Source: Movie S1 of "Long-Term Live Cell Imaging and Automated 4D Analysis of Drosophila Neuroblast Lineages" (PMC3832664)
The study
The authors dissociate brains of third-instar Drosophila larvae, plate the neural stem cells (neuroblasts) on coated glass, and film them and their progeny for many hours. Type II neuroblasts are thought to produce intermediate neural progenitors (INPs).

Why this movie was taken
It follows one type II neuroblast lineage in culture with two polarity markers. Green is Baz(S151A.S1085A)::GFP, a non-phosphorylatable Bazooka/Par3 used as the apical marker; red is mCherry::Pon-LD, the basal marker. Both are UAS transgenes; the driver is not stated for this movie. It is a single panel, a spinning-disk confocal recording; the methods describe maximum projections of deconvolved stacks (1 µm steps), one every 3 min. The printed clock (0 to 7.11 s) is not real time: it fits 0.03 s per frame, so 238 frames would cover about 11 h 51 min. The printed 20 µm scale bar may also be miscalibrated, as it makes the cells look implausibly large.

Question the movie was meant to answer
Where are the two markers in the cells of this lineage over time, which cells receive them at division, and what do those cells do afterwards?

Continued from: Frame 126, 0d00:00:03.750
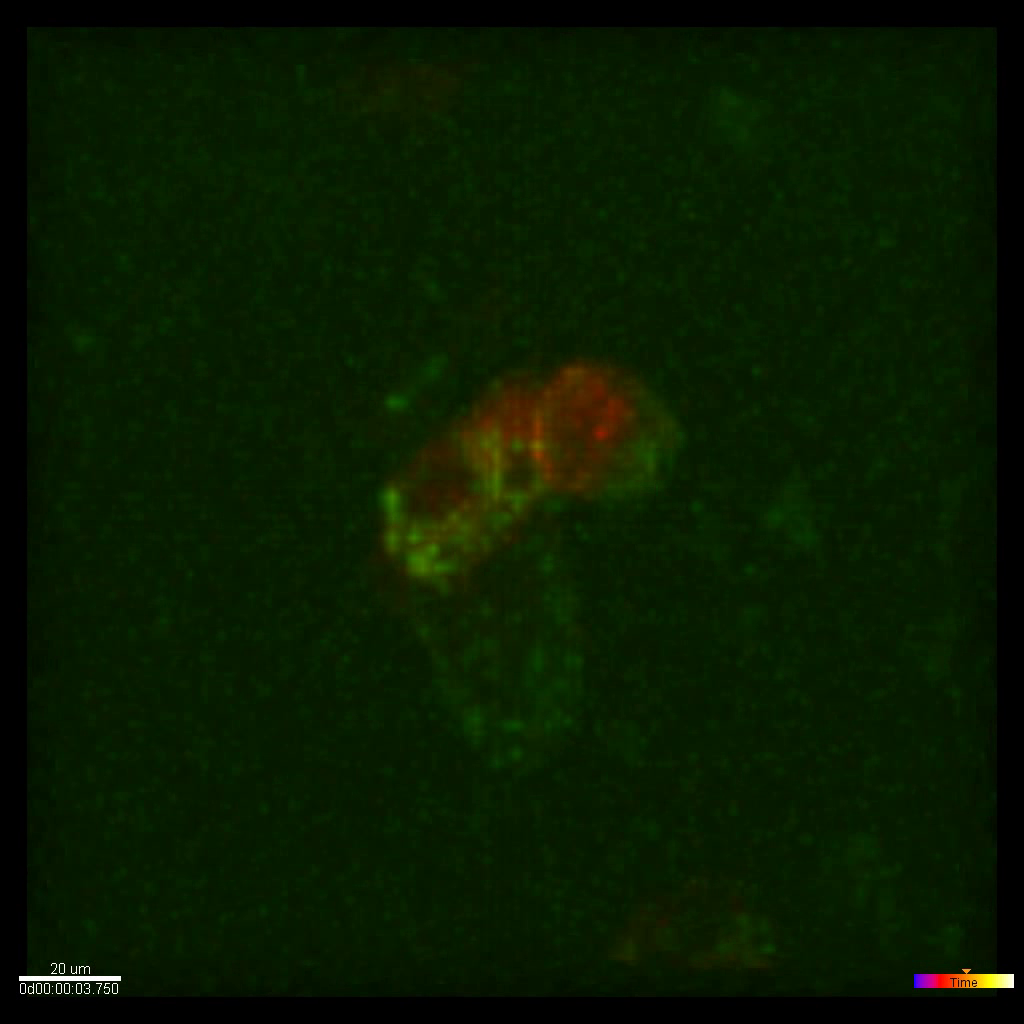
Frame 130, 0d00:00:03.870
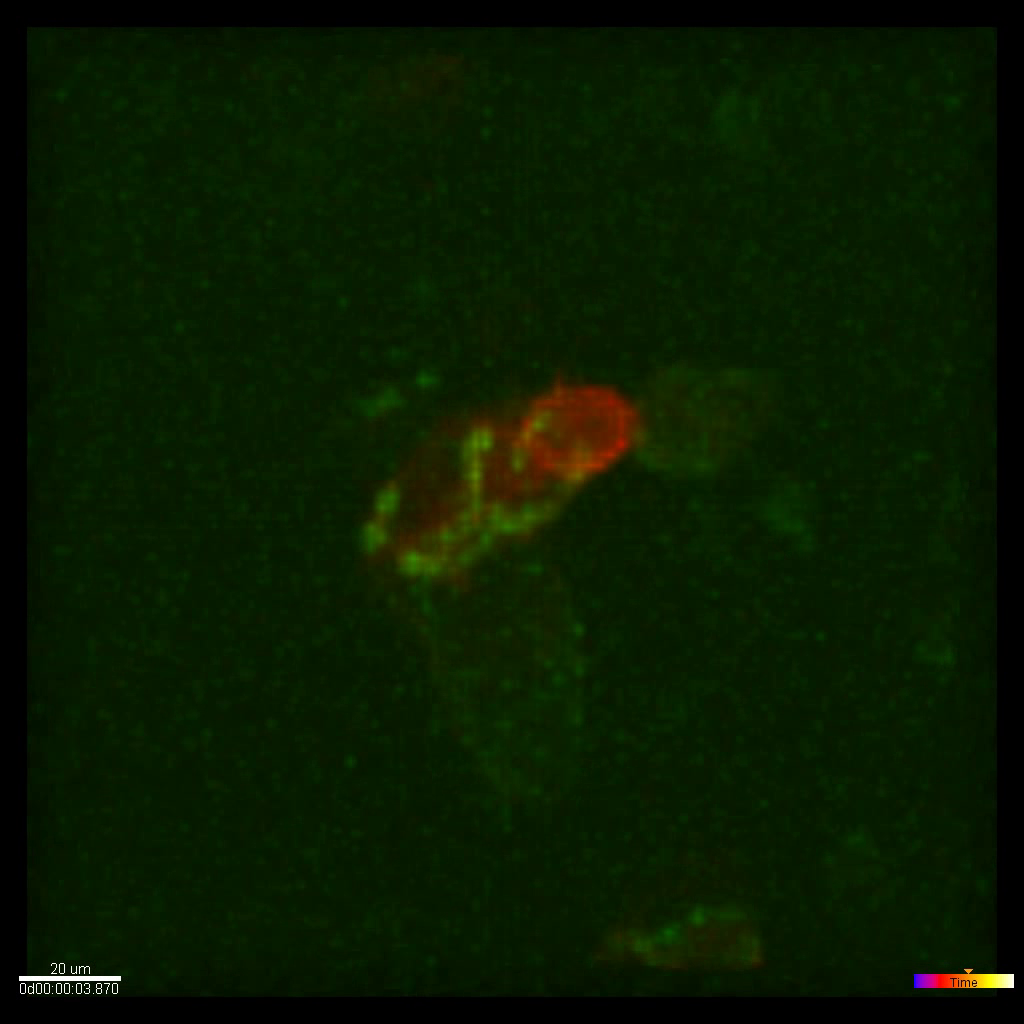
The older daughter completes its own asymmetric division, supporting the reading that it is a matured INP about 6 h after birth. For about 9 minutes it holds an almost spherical shape while its axis sharpens: Baz settles into a crescent on the free side and Pon-LD occupies the larger sibling-facing part. It then cleaves within 3 minutes. The inner daughter takes nearly all the Pon-LD, which rings its whole cortex, while the slightly larger outer daughter keeps only diffuse, weak Baz and already loses its roundness. By their markers these are probably a ganglion mother cell and a self-renewed INP, but only their later divisions can test this. As in the neuroblast, the Baz crescent fades as mitosis ends.

The undivided siblings meanwhile resolve their Baz meshwork into a straight line between them and a band along the neuroblast-facing border, again suggesting retention at contacts. The neuroblast lengthens and stays unpolarised, so INP and neuroblast cycle independently.

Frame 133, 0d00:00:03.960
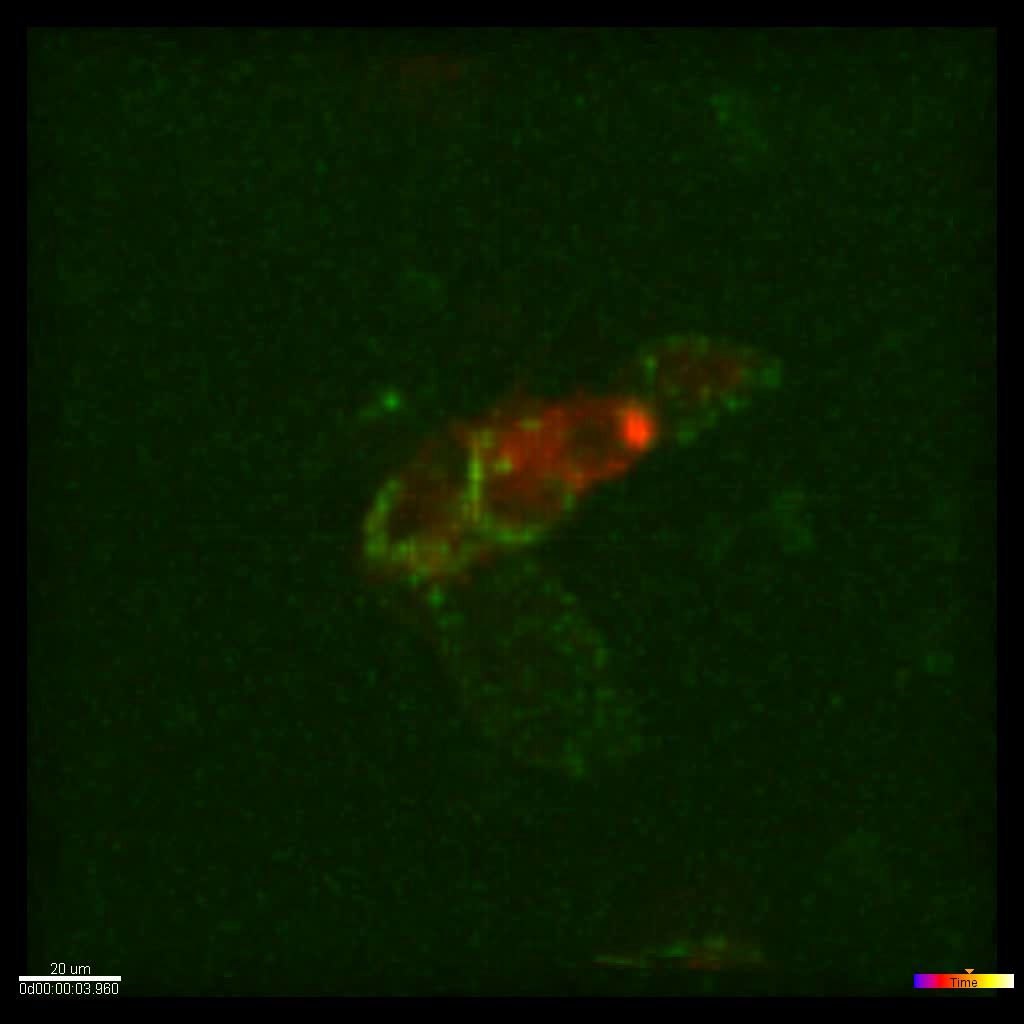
The newborn pair leaves mitosis, and over about 9 minutes the smaller daughter, the presumed ganglion mother cell, gathers its Pon-LD against its sister. The even cortical ring first thickens on that side, then within another 3 minutes condenses into a compact, bright spot that persists as the rest of the ring dims. Similar Pon-LD spots followed all three earlier neuroblast cleavages, which favours the former cleavage site over chance membrane overlap; Pon-LD may collect on membrane around the midbody, though no midbody marker confirms this. The dark centre that opens in this cell is probably its re-forming nucleus.

The outer daughter, the presumed INP, elongates as its diffuse Baz resolves into cortical puncta, repeating the neuroblast's exit from mitosis. It also gains faint internal Pon-LD, perhaps released from the cortex, newly made or passed through an open bridge.

The undivided siblings keep the straight Baz line between them, while the neuroblast broadens at its free end and remains unpolarised, consistent with interphase.

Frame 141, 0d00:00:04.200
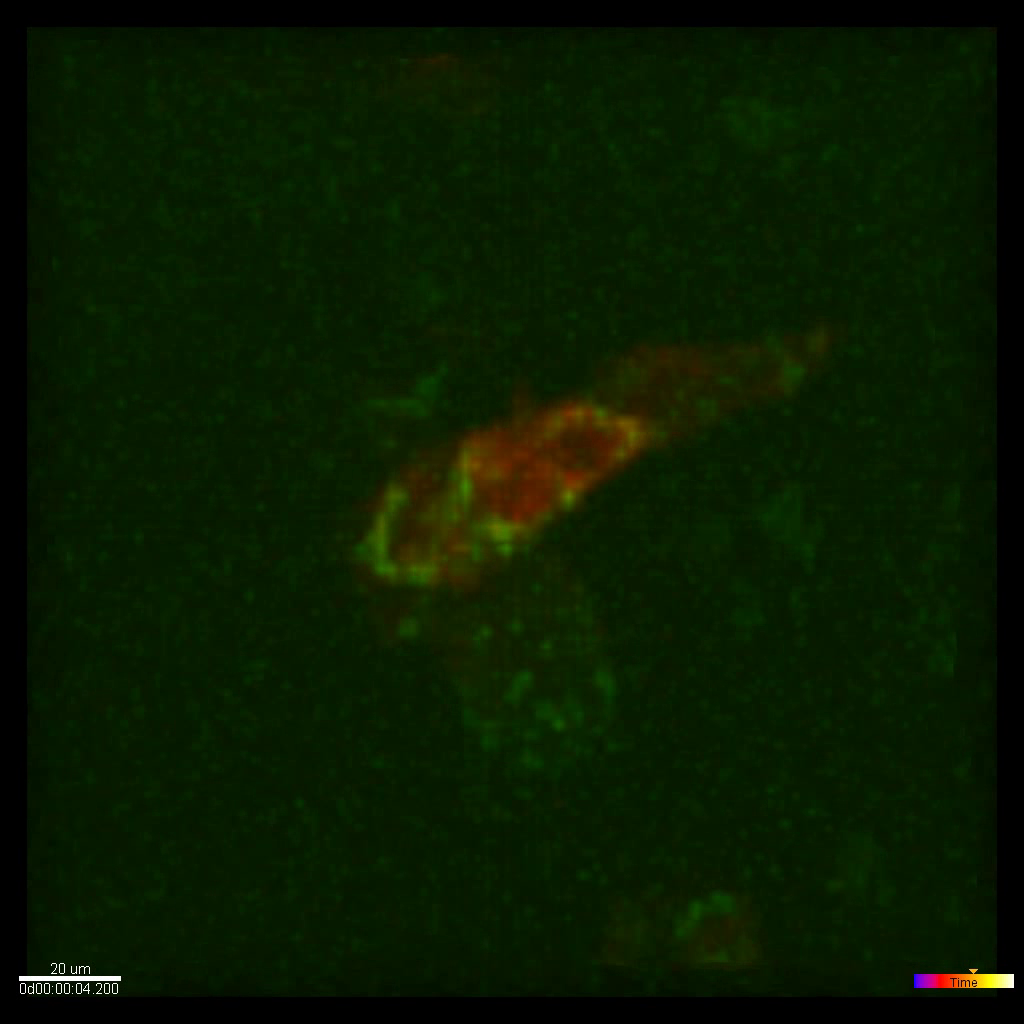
The new INP–GMC pair settles into interphase shapes. Within about 6–9 minutes the presumed ganglion mother cell loses its bright Pon-LD spot, so this was a brief feature of mitotic exit, consistent with remodelling of the former cleavage site. Pon-LD now lies around a dark centre, probably the nucleus, and Baz appears along the cortex, particularly toward its sister. Since the cell inherited little visible Baz, this is probably newly made or recruited from its cytoplasm, although overlap with the sister could contribute.

The presumed INP stretches into a tapered process with a Baz-marked tip, resembling its mother before mitosis. This suggests that mitotic rounding only briefly interrupts an adherent, protrusive state.

The neuroblast shortens slightly, and its fine Baz puncta give way to coarser clusters, most evident in its free half by the end. Only about 80 minutes after its last division, this may be early preparation for mitosis, but there is no crescent yet. The siblings' straight Baz line becomes oblique and patchier, suggesting their contact is rearranging.

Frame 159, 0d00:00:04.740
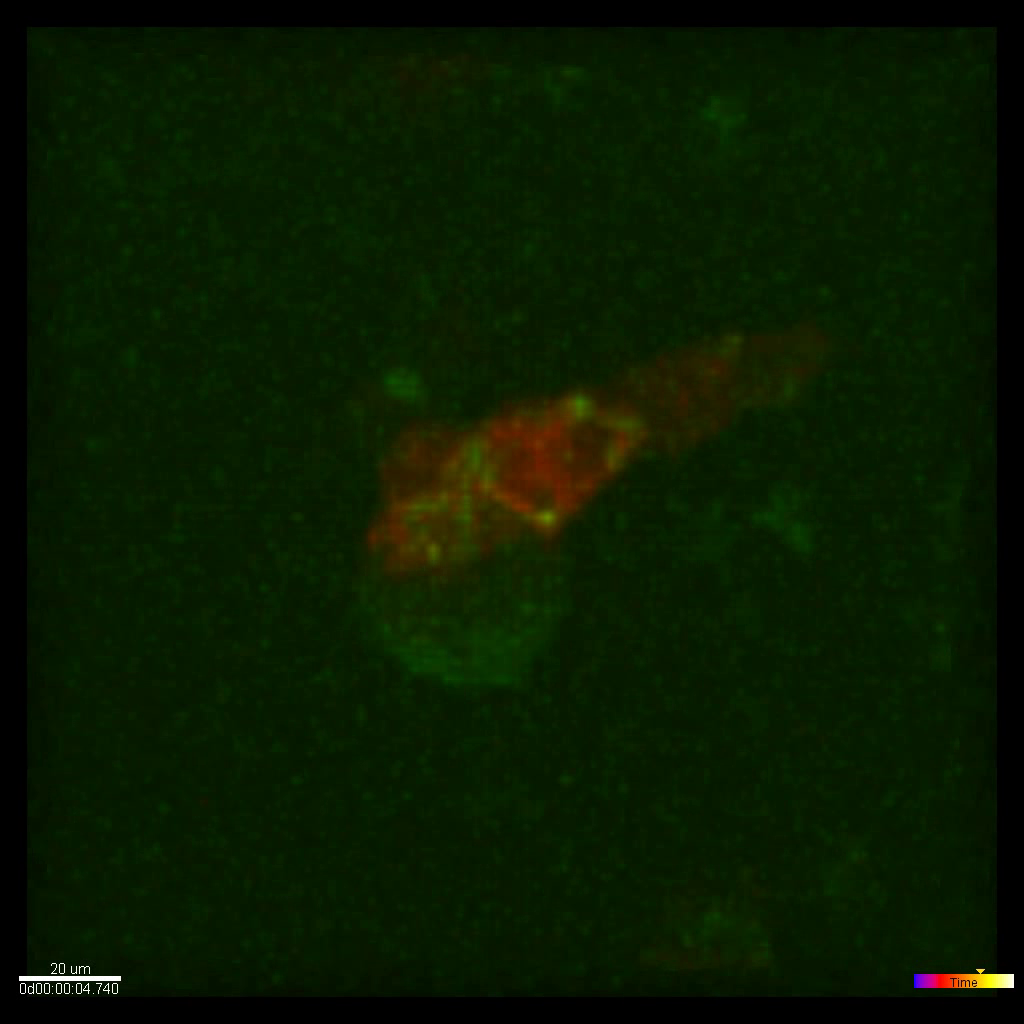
The neuroblast enters its fourth mitosis of the movie and rebuilds its axis, about 2.2 h after its last division and close to the previous interval of about 2.4 h. For roughly the first 40 minutes it stays irregular, and its coarse Baz clusters become fewer and fainter. It then shortens and rounds against its progeny, and within the last 9 minutes or so scattered puncta give way to a broad Baz crescent at the free pole. Aurora A and aPKC activity with cortical flow probably drive this, as in other neuroblasts. A Pon-LD cap cannot be separated from the overlapping progeny, and no furrow is visible.

The progeny rearrange: Baz first strengthens along their neuroblast-facing side, then resolves into lines and corner-like spots between cells, as expected for remodelled contacts. None rounds up; the presumed INP keeps a blunter process and no crescent.

Correction: the earlier coarse clusters dispersed before the crescent formed, so they were probably not early mitotic preparation.

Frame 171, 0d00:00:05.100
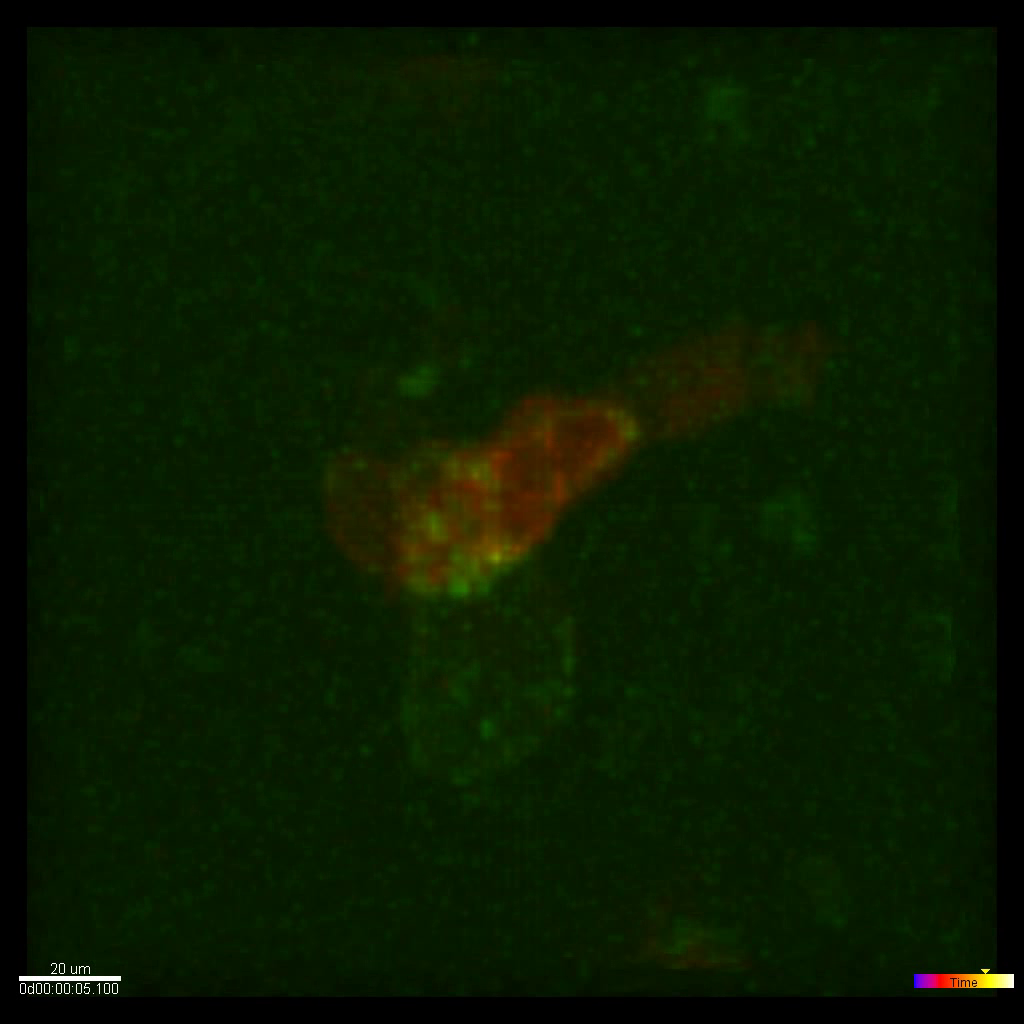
The neuroblast completes its fourth division, about 2.4 h after its last cleavage, matching the previous cycle but shorter than the first, which took about 3.25 h. In the first 6 minutes its Baz crescent tightens at the free pole while Pon-LD arcs across the progeny-facing cortex, revealing the basal cap that overlap had hidden. Within the next 6 minutes it cleaves: a rounded daughter ringed by Pon-LD appears among its siblings, and the neuroblast keeps only diffuse Baz.

The neuroblast's Baz then breaks into bright puncta scattered over the whole cell, which shrink and fade over about 18 minutes as the cell elongates away from its progeny. The smooth cap has probably lost its mitotic support, leaving oligomers that slowly disassemble or disperse.

The newest daughter, presumably an immature INP, loses its ring and probably forms the side bulge. A small Pon-LD patch appears beside the neuroblast 6–9 minutes after cleavage and then fades; it resembles the earlier cleavage-site pulses, but is weaker and harder to separate from overlapping siblings. Baz clusters thicken where progeny meet the neuroblast, again favouring contact retention, though projection cannot say which cell holds them. The older presumed INP stays elongated and unpolarised.

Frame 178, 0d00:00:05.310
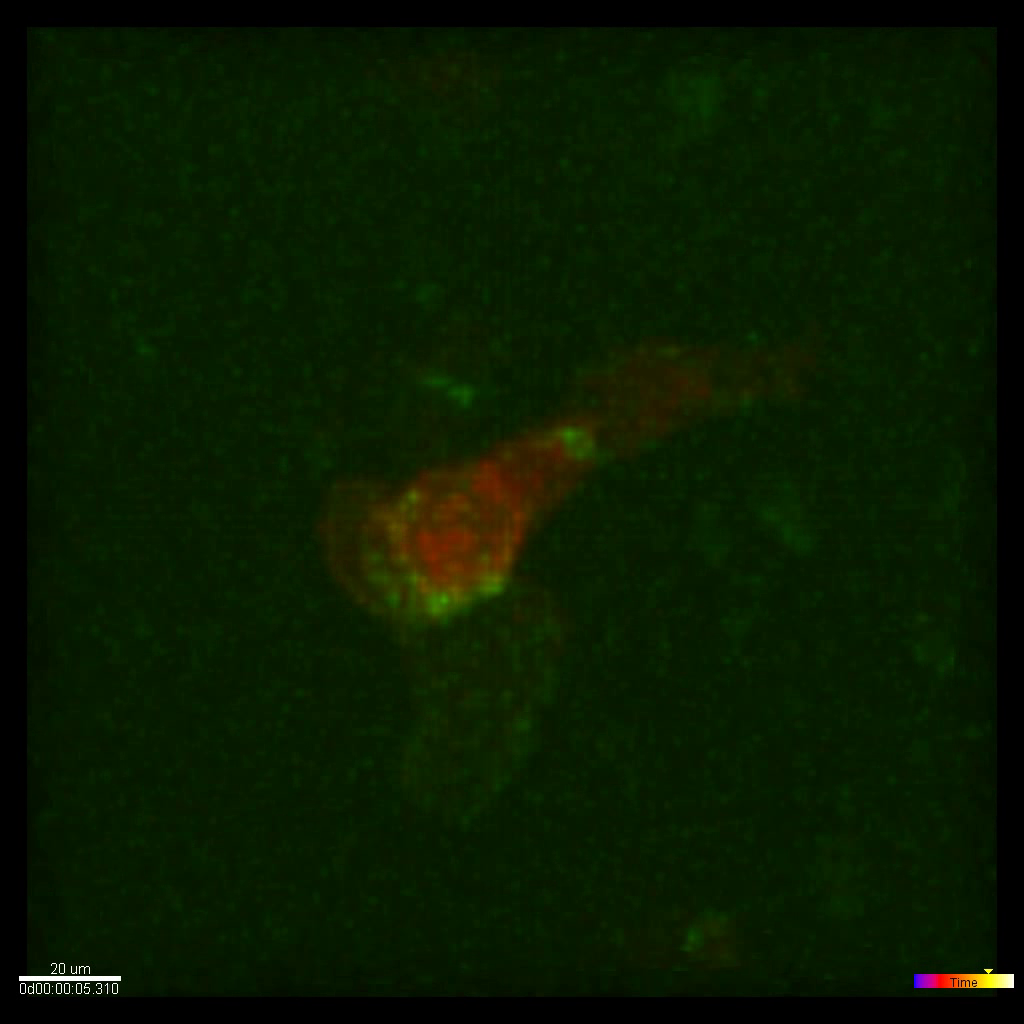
One of the progeny next to the neuroblast rounds up and is probably approaching mitosis. Over the first 15 minutes or so its irregular outline becomes nearly circular and Pon-LD rings its cortex, thickest toward the neighbouring progeny cell along the chain, while Baz lies mainly on the neuroblast-facing side and flank. This resembles the first INP before it divided. If this is the neuroblast's second daughter, it is about 5.5 h old, close to the first INP's age at that stage, but its identity is lost in the crowded cluster. Baz here borders other cells, so contact retention could mimic a crescent. In the last 3 minutes the ring weakens and Pon-LD looks stronger centrally, perhaps from cortex projected over the cell; no furrow is visible.

The neighbouring chain cell narrows as its arc of Baz condenses into a spot where it meets the stretched presumed INP, consistent with a shrinking adhesive contact. The neuroblast lengthens and its Baz puncta fade further, as expected in interphase.

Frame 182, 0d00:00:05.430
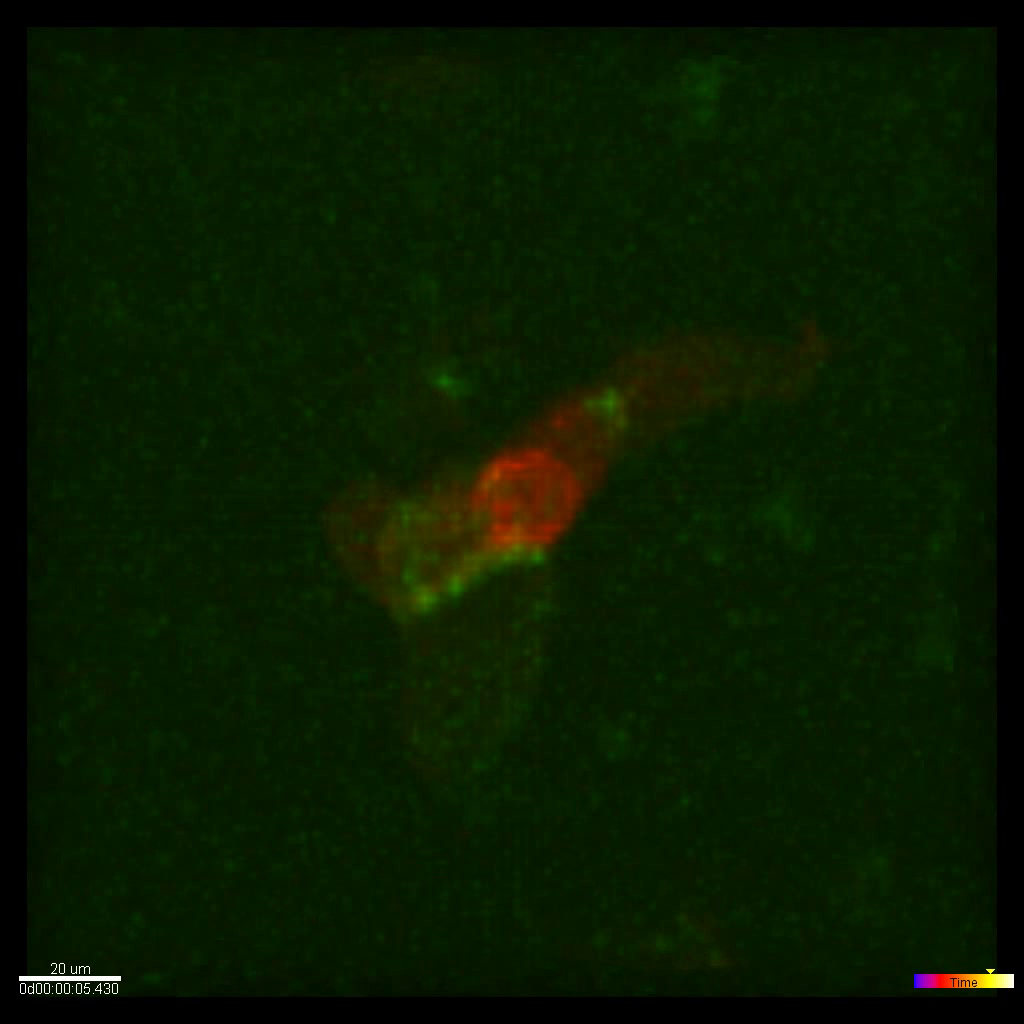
A second progeny cell divides asymmetrically, confirming that its rounding was mitotic and that it is probably another matured INP. If it is the neuroblast's second daughter, it divides about 5.75 h after birth, a little sooner than the first INP's 6.4 h. For about 9 minutes it stays nearly spherical while Pon-LD concentrates on the cortex facing the neighbouring chain cell, and Baz remains on the opposite flank and along the neuroblast border. It cleaves within the next 3 minutes: a small daughter beside the chain cell takes most of the Pon-LD around its cortex, leaving its larger, Baz-bearing sister little. They are probably a ganglion mother cell and a renewed INP, as in the first INP division, though overlap blurs the sister's outline.

Baz along the neuroblast border persists through cleavage as a beaded line spanning both daughters, so much of it probably marks contact rather than the apical pole. The neuroblast stays elongated and unpolarised, again cycling independently.

